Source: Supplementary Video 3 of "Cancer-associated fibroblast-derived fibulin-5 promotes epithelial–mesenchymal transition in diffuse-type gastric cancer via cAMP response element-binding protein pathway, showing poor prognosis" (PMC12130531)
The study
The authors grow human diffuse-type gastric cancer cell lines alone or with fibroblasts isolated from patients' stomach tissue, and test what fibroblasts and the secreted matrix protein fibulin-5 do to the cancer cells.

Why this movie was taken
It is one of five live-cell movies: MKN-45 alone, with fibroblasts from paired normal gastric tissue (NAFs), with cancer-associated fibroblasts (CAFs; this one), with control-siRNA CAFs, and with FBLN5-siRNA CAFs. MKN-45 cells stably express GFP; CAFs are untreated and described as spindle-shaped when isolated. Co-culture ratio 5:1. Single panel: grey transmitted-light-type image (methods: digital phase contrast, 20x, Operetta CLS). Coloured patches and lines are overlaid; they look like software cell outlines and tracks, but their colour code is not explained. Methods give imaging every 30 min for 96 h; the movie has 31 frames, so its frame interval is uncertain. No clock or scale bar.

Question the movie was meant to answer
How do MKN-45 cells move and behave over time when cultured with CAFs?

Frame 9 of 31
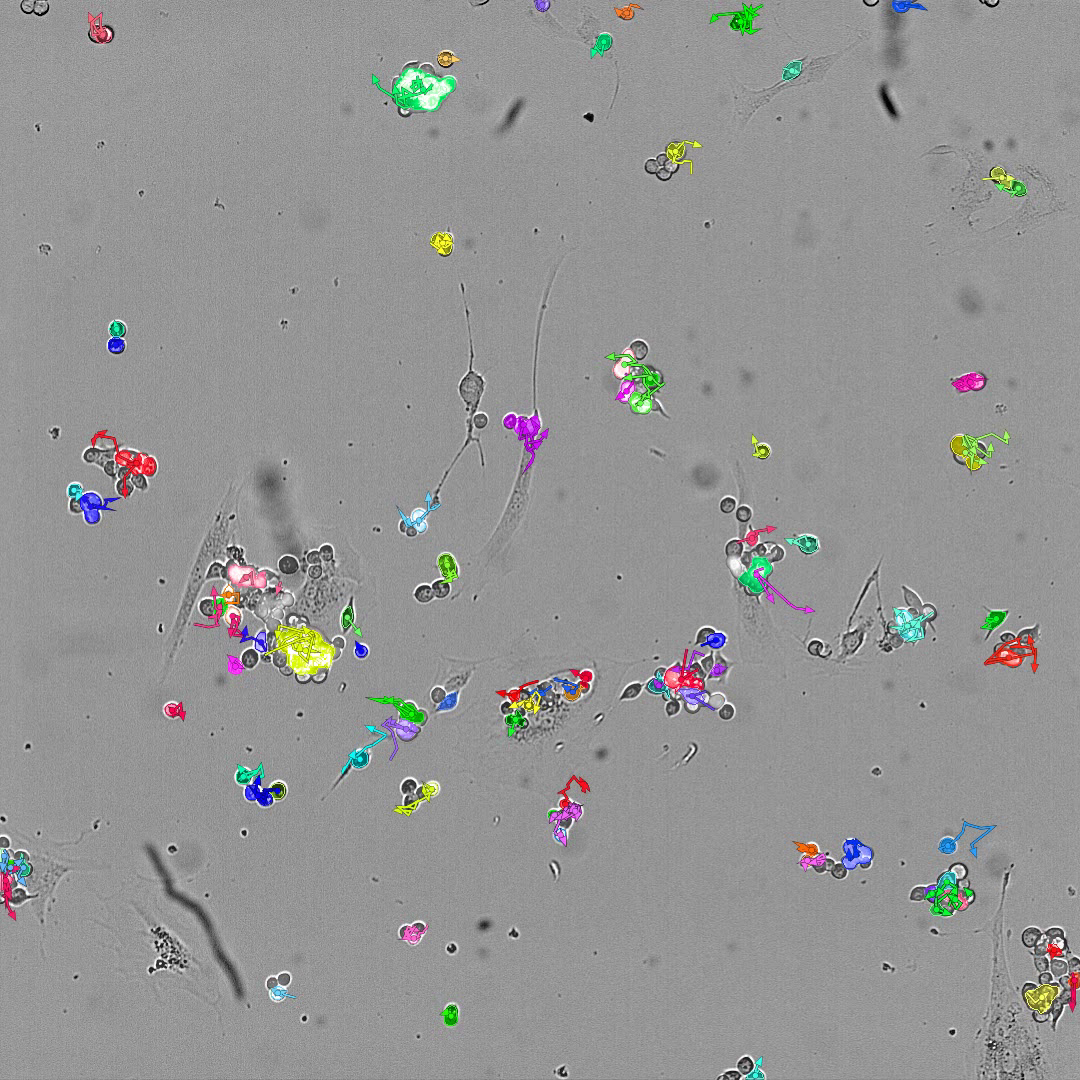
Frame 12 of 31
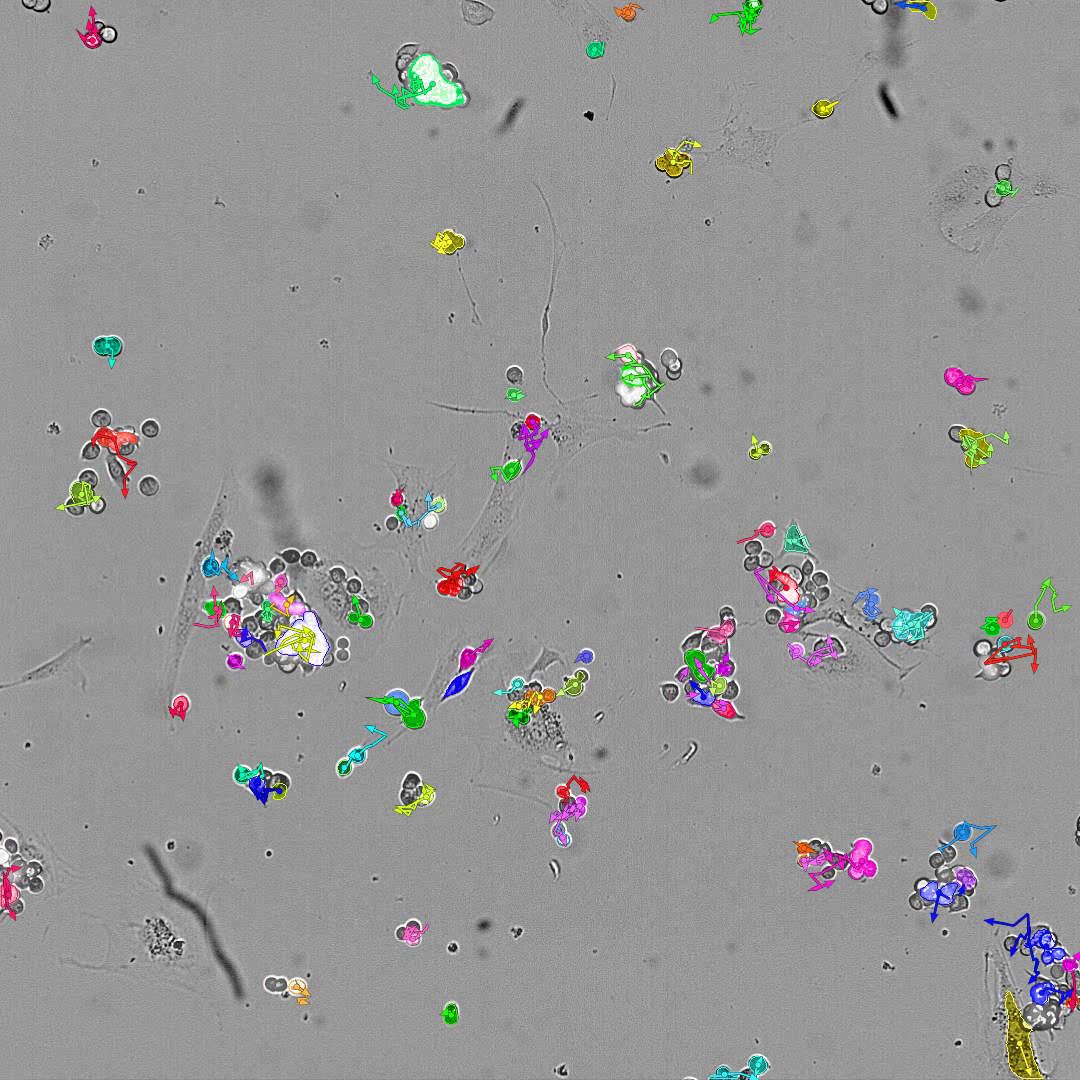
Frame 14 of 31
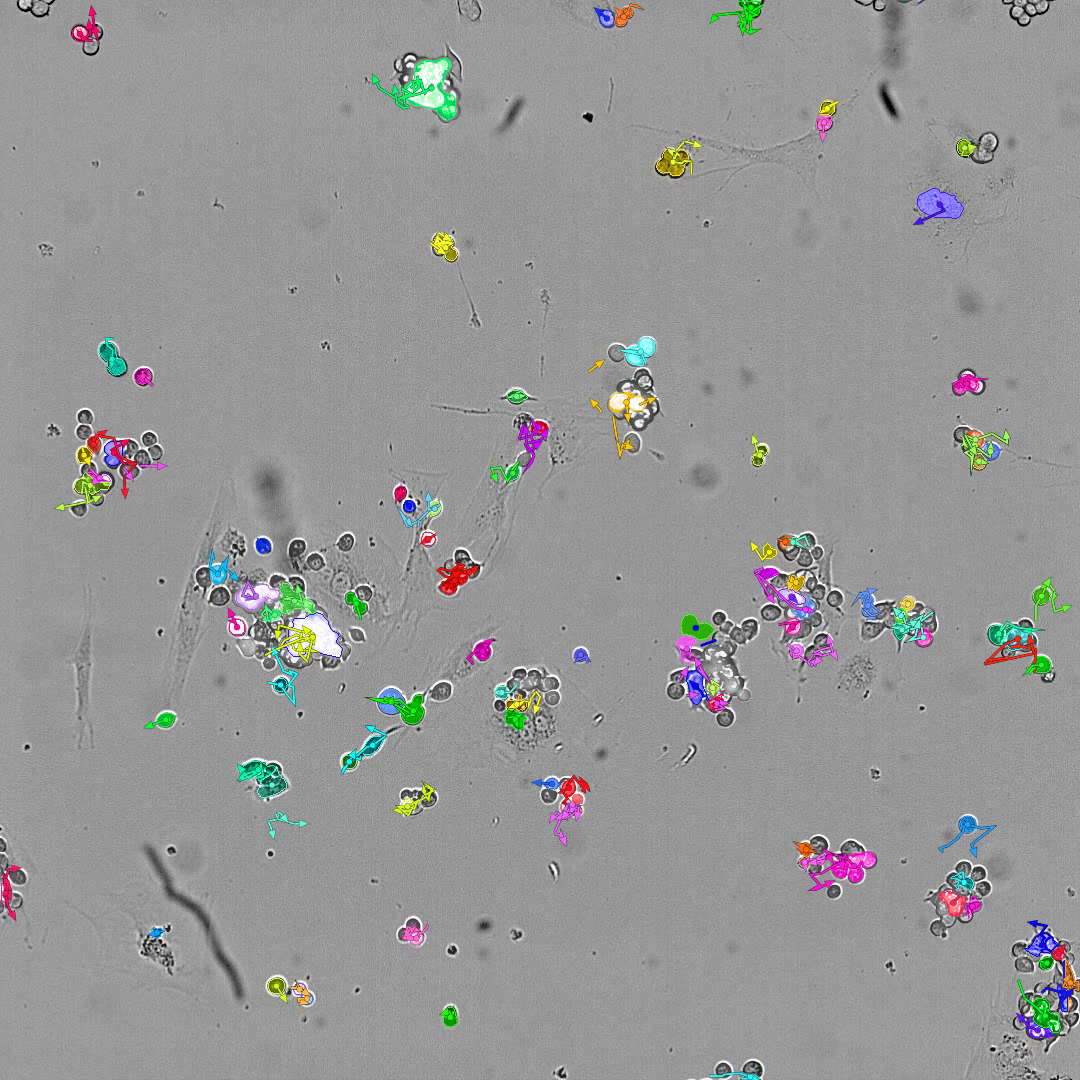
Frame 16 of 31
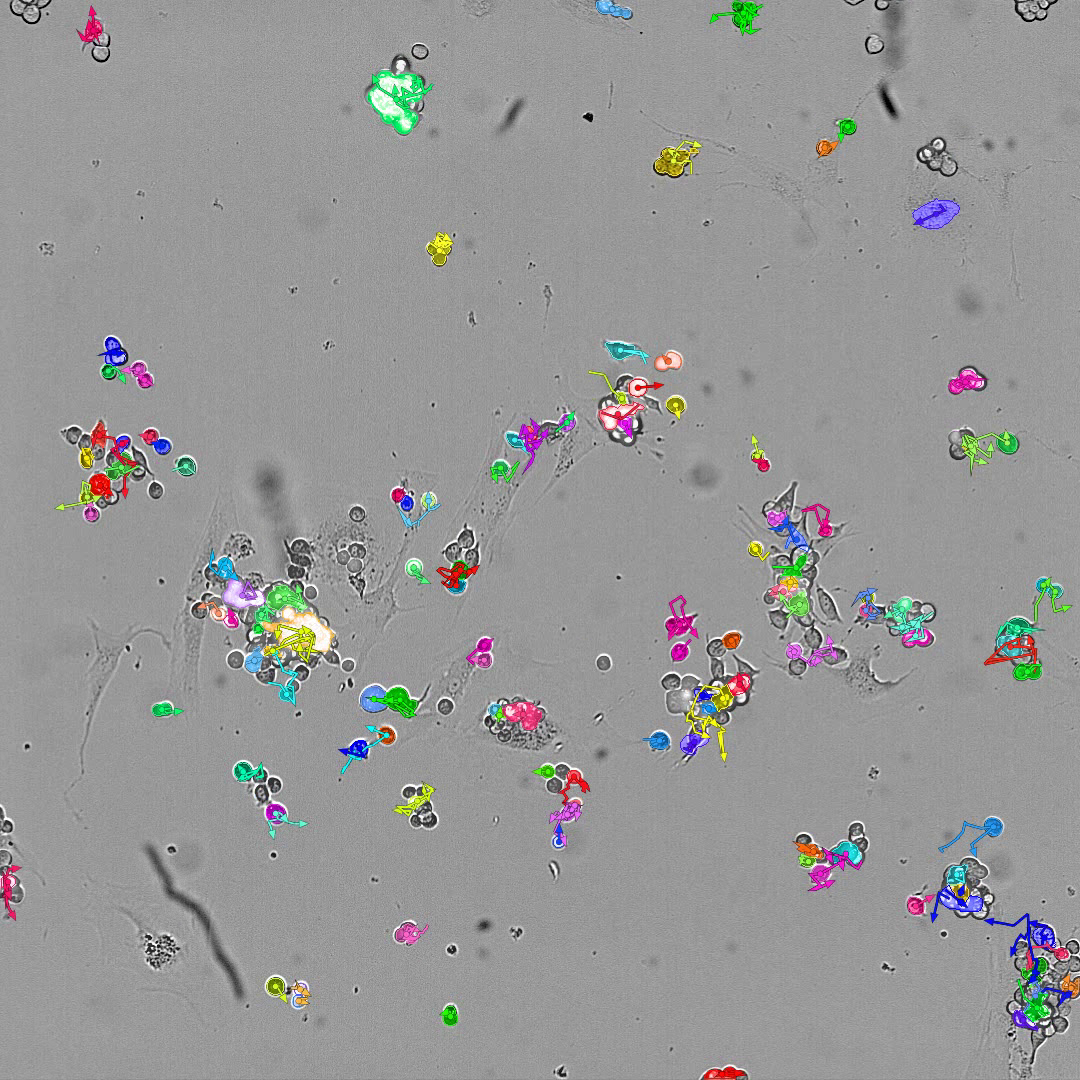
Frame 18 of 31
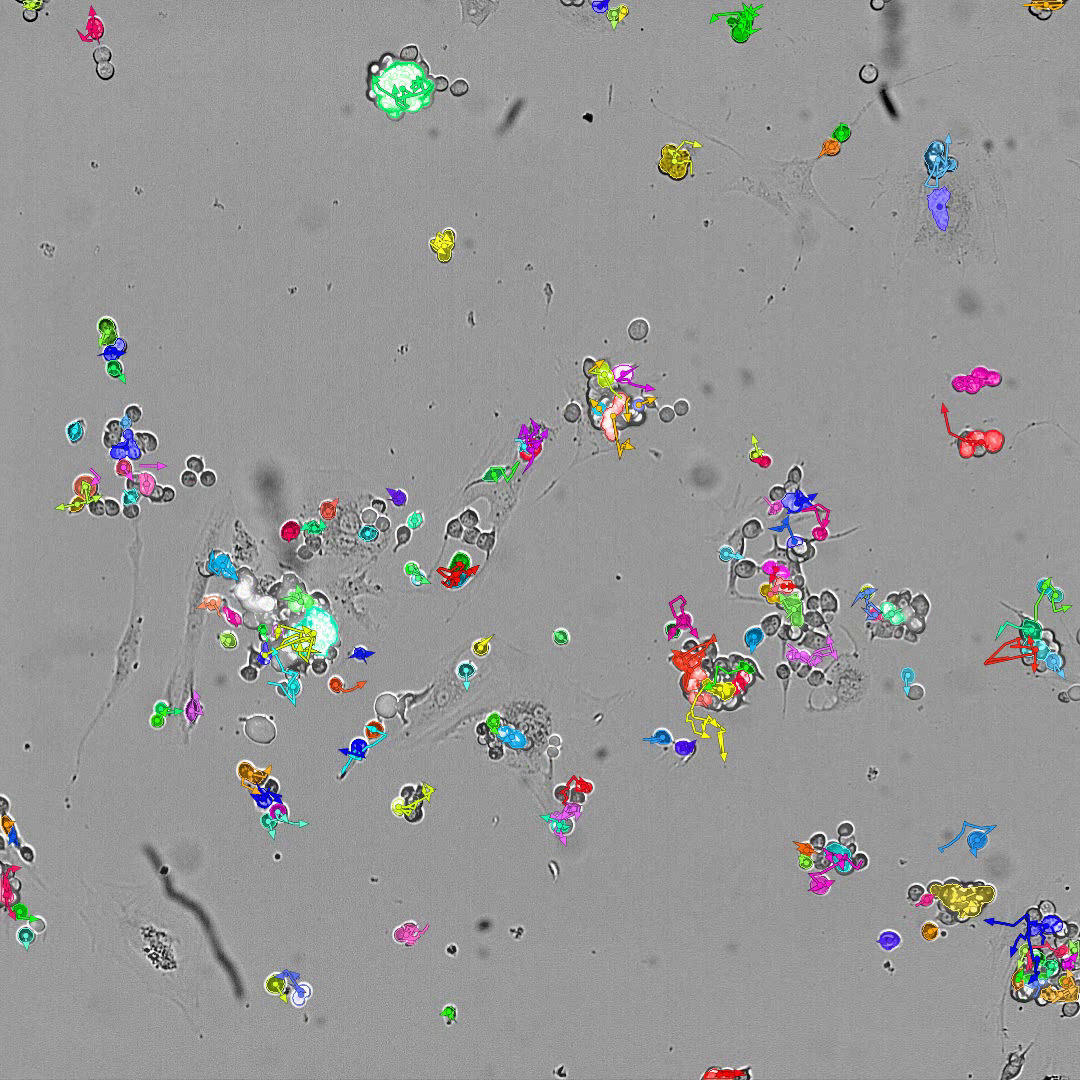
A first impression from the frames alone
The two large pale cells may be sisters: one pale cell on the CAF becomes two overlapping large bodies, and one later leaves. Frames: one large pale cell sits on this CAF through frame 8. From about frame 9 two large outlined bodies overlap there and stay together to frame 16. At frame 17 a large cell lies off the CAF toward the big cluster, and at frame 18 one pale cell is free while the other remains on the CAF. Inference: the pale cell may have divided around frames 8-10 into two large daughters, which would make it a proliferating enlarged (possibly polyploid) cell rather than a swelling, dying one. My earlier statement that neither divides covers only frame 18 onward. The overlay hides the cell borders, and an ordinary cell may have moved against the pale one instead.

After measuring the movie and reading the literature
An outsized pale cell probably divides in two
In one movie of stomach-cancer cells grown with patient fibroblasts, a single unusually large pale cell is replaced between two frames by a lobed mass and then by two somewhat smaller large pale cells, most likely because it divided, although its nucleus and DNA content were never seen.

The deciding tests are missing: no raw images without overlay, nuclear marker or DNA content are available. What follows rests on size and shape in one event, in one of five movies.

What is seen. A large, smooth, pale cell sits on a thin fibroblast from frame 1. Its inscribed diameter goes from 22.1 px at frame 2 to 26.0 px at frame 8; isolated round cells have a median near 16 px. At frame 9 the single sphere is gone, replaced by a mass of 3-4 lobes, the two main ones 19.8 px each. From frame 10 two round pale bodies lie together, 24.7 and 22.4 px by frame 14. There is no file splice there.

Why division is favoured (about 65%). Had a second cell simply arrived, the 26 px sphere should still be there at frame 9. Summed volume at that frame is near the parent's (0.88, or about 1.06 by eye with a third lobe). One ordinary cell nearby, replaced by two, gives 1.04, though that link is inferred too. The products are alike and paler than their neighbours.

What speaks against it. Frame 9 is lobed, as a blebbing cell would be, and is the only intermediate. Small pale lobes already touched the parent. By eye the upper product is nearly parent-sized at once, and summed volume reaches 1.50 by frame 14. That is fast growth, the more so if frames are 30 min apart; Methods and Supplementary Fig. 4c disagree on duration. The lower body then stays near 22 px, and the free cell is lobed at frame 30. Merging of an attached pale cell (20%) or blebbing (15%) remain possible.

The departure. At frame 17 one of the pair is gone and a large body appears about 80 px away by the big cluster; at frame 18 a pale cell is free. I put identity at about 70%: a smaller pale body at the cluster edge in frame 14 is an alternative source.

Other movies. None of four shows an outsized pale cell dividing, on a selective look. Pale cells occur in three of them, and one in Video 2 grows without clearly splitting. Dependence on CAFs is not supported.

Literature. Fig. 3, Supplementary Fig. 4 and the passages read report migration, wound closure and viability only. The nearest opened paper, PMC5177773, shows drug-induced giant ovarian cancer cells budding and splitting with labelled nuclei. What is left is one unproven example in an untreated gastric co-culture; ordinary mitosis of a large cell would explain it.

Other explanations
(1) The attached small pale lobe or a second pale cell became the second body and the original only deformed at f9: about 20%. For: lobe present in f4-8; upper product nearly parent-sized by eye; volume 1.50 by f14. Against: nothing parent-sized at f9.
(2) Blebbing or fragmentation of a swollen, dying cell: about 15%. For: f9 has several lobes, no nucleus is visible, the free cell is lobed at f30. Against: the lobes resolve into two smooth rounds that stay visible to f29; they enlarge to f14-16, after which the lower one is steady.
(3) An ordinary-sized MKN-45 cell moved against the pale one (first refuter): within rival 1, under 5%. The second body is pale and 22-23 px; neighbours are dark and about 16 px.
(4) The free cell came from the big cluster (second refuter): about 30%. For: the jump is about 80 px; a pale body sits at the cluster's lower-left edge near 248,665 in f14, with tinted patches there in f15-16, some 60 px from the f17 body. Against: it gave no inscribed circle above 21 px at f15-16, and one of the pair disappears from the fibroblast exactly at f17.
(5) The pale cell is a rounded fibroblast or another non-MKN-45 cell: open, since raw GFP is not shown.

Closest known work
Nearest opened: PMC5177773 (passages read), paclitaxel-induced polyploid giant ovarian cancer cells under H2B/tubulin/FUCCI time-lapse, which bud small daughters and also undergo split division. Same: outsized cancer cells can yield daughters. Differs: drug-induced, nuclei labelled. Left as new: only that one possible example appears in an untreated gastric co-culture, without nuclear proof. PMC9957731 (passages read): ovarian carcinoma organoids, ordinary mitosis beside giant-cell formation. PMC11394378 (passages read): commentary on amitotic division of polyploid cells. PMC5369993 (abstract only): sarcoma lines mix diploid and tetraploid cells, highly motile in vitro. PMC8481288 (abstract only): giant ovarian cancer cells and fibroblast reprogramming. Six searches returned no report of dividing large MKN-45 cells; that does not show absence.

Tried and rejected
Automatic halo fits on overlaid cells often locked onto track lines (18.3 px at f2, None at f10) and were dropped. Single-channel and maximum views showed the f9 lobes but no nuclei. Whole-field counts of large bodies failed because clumps give large circles, so an arriving large cell was judged by eye only. CAF dependence is not supported: pale cells occur in other movies. My first draft said nothing pale stood at the cluster edge before f17, gave wrong distances for the control cell and said both products kept enlarging; all are corrected here.

